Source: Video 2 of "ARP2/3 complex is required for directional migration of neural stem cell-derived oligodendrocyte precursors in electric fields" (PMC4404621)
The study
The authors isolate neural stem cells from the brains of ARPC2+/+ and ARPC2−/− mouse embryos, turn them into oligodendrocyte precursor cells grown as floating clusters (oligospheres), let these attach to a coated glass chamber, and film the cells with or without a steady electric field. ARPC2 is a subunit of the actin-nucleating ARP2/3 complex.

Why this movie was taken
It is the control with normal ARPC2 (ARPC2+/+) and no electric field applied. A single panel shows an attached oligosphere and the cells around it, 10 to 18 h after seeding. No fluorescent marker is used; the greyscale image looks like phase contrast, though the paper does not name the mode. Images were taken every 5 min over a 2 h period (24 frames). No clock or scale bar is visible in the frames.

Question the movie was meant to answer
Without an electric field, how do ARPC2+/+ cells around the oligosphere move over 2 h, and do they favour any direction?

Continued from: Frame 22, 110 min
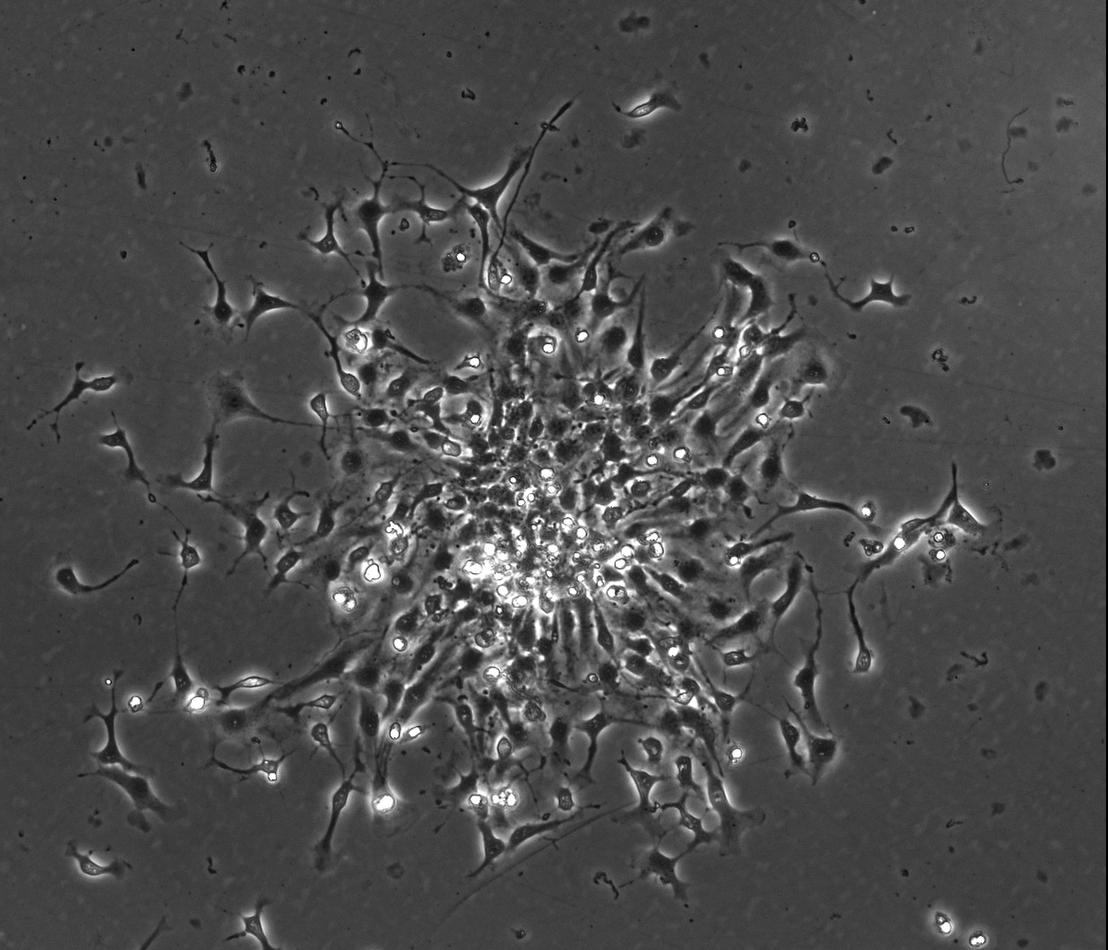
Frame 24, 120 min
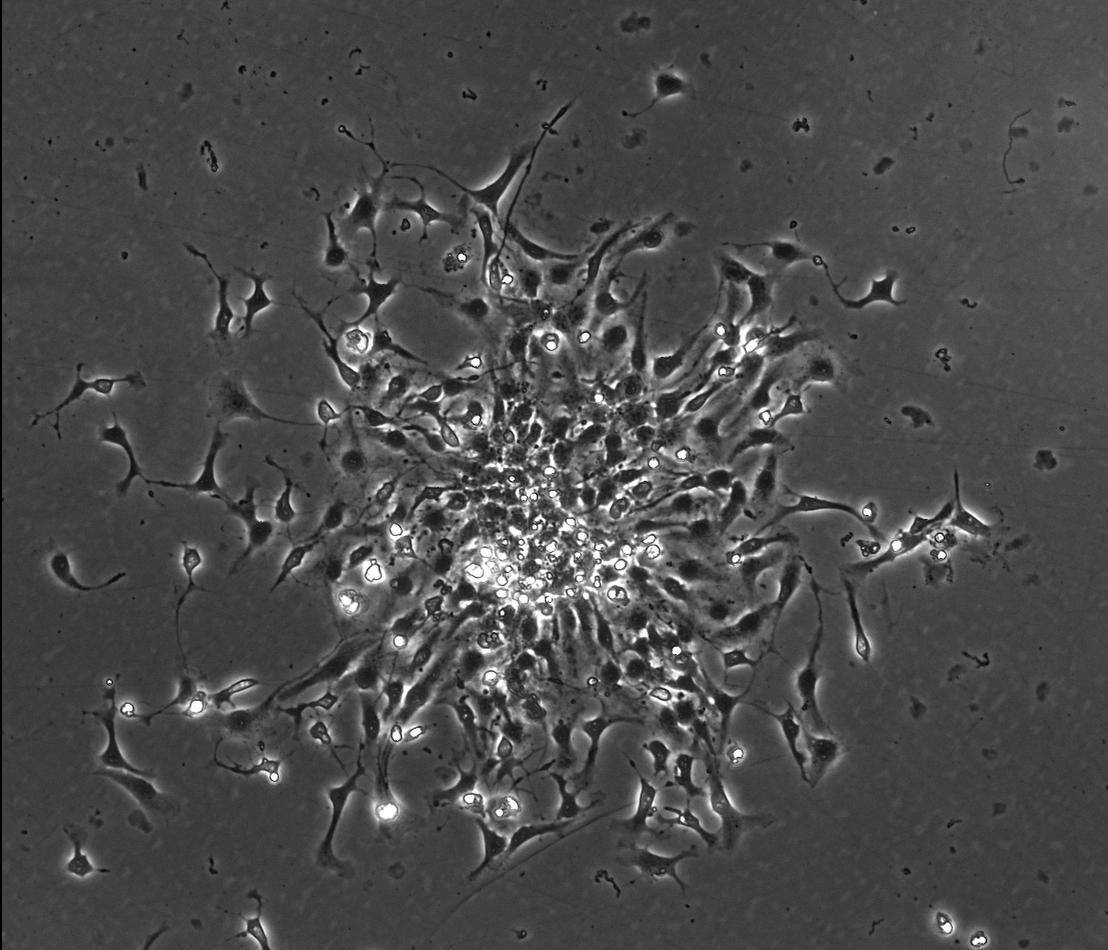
As the movie ends, the cells still travel by making a front and releasing a rear, each on its own heading. At the upper left, the cell that had emerged from the halo draws in its long inward process, which is a thin thread at 115 min and gone by 120 min, and the cell becomes compact and branched beside the spindle. Such a quick release suggests rear adhesions gave way under myosin tension. Nearby, another halo-edge cell's soma slides inward.

The solitary cell advances outward, spreading a front ahead of a thin tail. The isolated lower-left cell withdraws a lateral process and turns instead. Contacts also change: the upper left-flank cell loses its link to the cell below while its rear meets a branched neighbour's process.

The upper-left rounded cell never visibly divides. Overall, these ARPC2+/+ cells are motile but show no common direction by eye, the no-field baseline expected, though tracking more cells would be needed to exclude a weak bias. Without an ARPC2-null comparison, ARP2/3's role here stays inferred.

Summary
Cells from an attached oligosphere occupy open substrate on every side at 0 min and keep exploring it for 2 h without a field. Each cell extends a process, then either moves its soma into it or withdraws it and chooses another. ARP2/3-built protrusion, adhesion and myosin contraction probably drive this cycle, though none is visualised.

The solitary cell beyond the halo moves outward until 26 min, returns to a long process's tip by 47 min, slides farther in alongside that process until 73 min, spreads away from it at 78 min and releases it by 83 min. It then drifts sideways before advancing outward again after 110 min, ending about as far from the oligosphere as it began. On the left flank, cells become compact by 16 min and respread by 31 min. An upper-left multi-branched cell becomes a spindle by 57 min, then forks again. The isolated lower-left cell rounds at 94 min and respreads by 110 min, when left-flank cells also release their rears. The crowded core persists, and the halo's overall extent changes little, since outward and inward moves coexist.

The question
The movie answers this partly. ARPC2+/+ cells are clearly motile without a field, but they move individually and unevenly, pausing, turning and sometimes reversing, and I see no shared direction. Of 18 outer cells followed by hand, roughly four end nearly a soma's width or more farther from the oligosphere, five end nearer and nine stay at about the same distance, with net headings scattered. The solitary cell shows reversal best (0, 26, 73 and 120 min). Opposed headings appear at the upper left, where the spindle moves inward and a halo cell moves outward between 94 and 120 min, while left-flank and lower-left cells turn separately. A weak bias, either along one axis or radially away from the sphere, could escape so small a sample of recognisable cells. Excluding it needs all somas tracked, and without a scale bar I give no speeds. One oligosphere cannot show variability, nor test ARPC2's role.

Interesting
First, contact may repel, but it may also simply push. While the solitary cell lies against the long process, the process's tip shifts toward the halo; on release at 83 min the tip moves partly back out and the cell departs. This could be mutual contact inhibition, since oligodendrocyte precursor processes are known to retract from some glial contacts (PMC4181976), or mechanical displacement. Confidence is low: it is one encounter, the tip also drew back a little at 0–16 min, and the cell also turned without contact. Scoring many collisions against matched free cells would test it.

Second, motility differs between cells. The flat, broad cell at the left halo edge and the branched cell at the far upper right barely move their somas, while one left-flank cell travels several soma widths. They could be another lineage or more strongly adherent; the difference is clear, its cause is not. Staining afterwards for Olig2, GFAP, βIII-tubulin and paxillin would help.

Third, a small round bright body travels with the lower-left chain throughout. At 0 min it already sits at the end of a long process of the chain's front cell. It then comes to lie beside the chain cell that turns bright at 21 min, and after 63 min it moves off along the front cell's tail. It was therefore not seen to bud from the bright cell, and is more likely a carried fragment or dying cell. The movement is certain, its nature uncertain; membrane and nuclear dyes, a death marker and cutting the tail would test this.

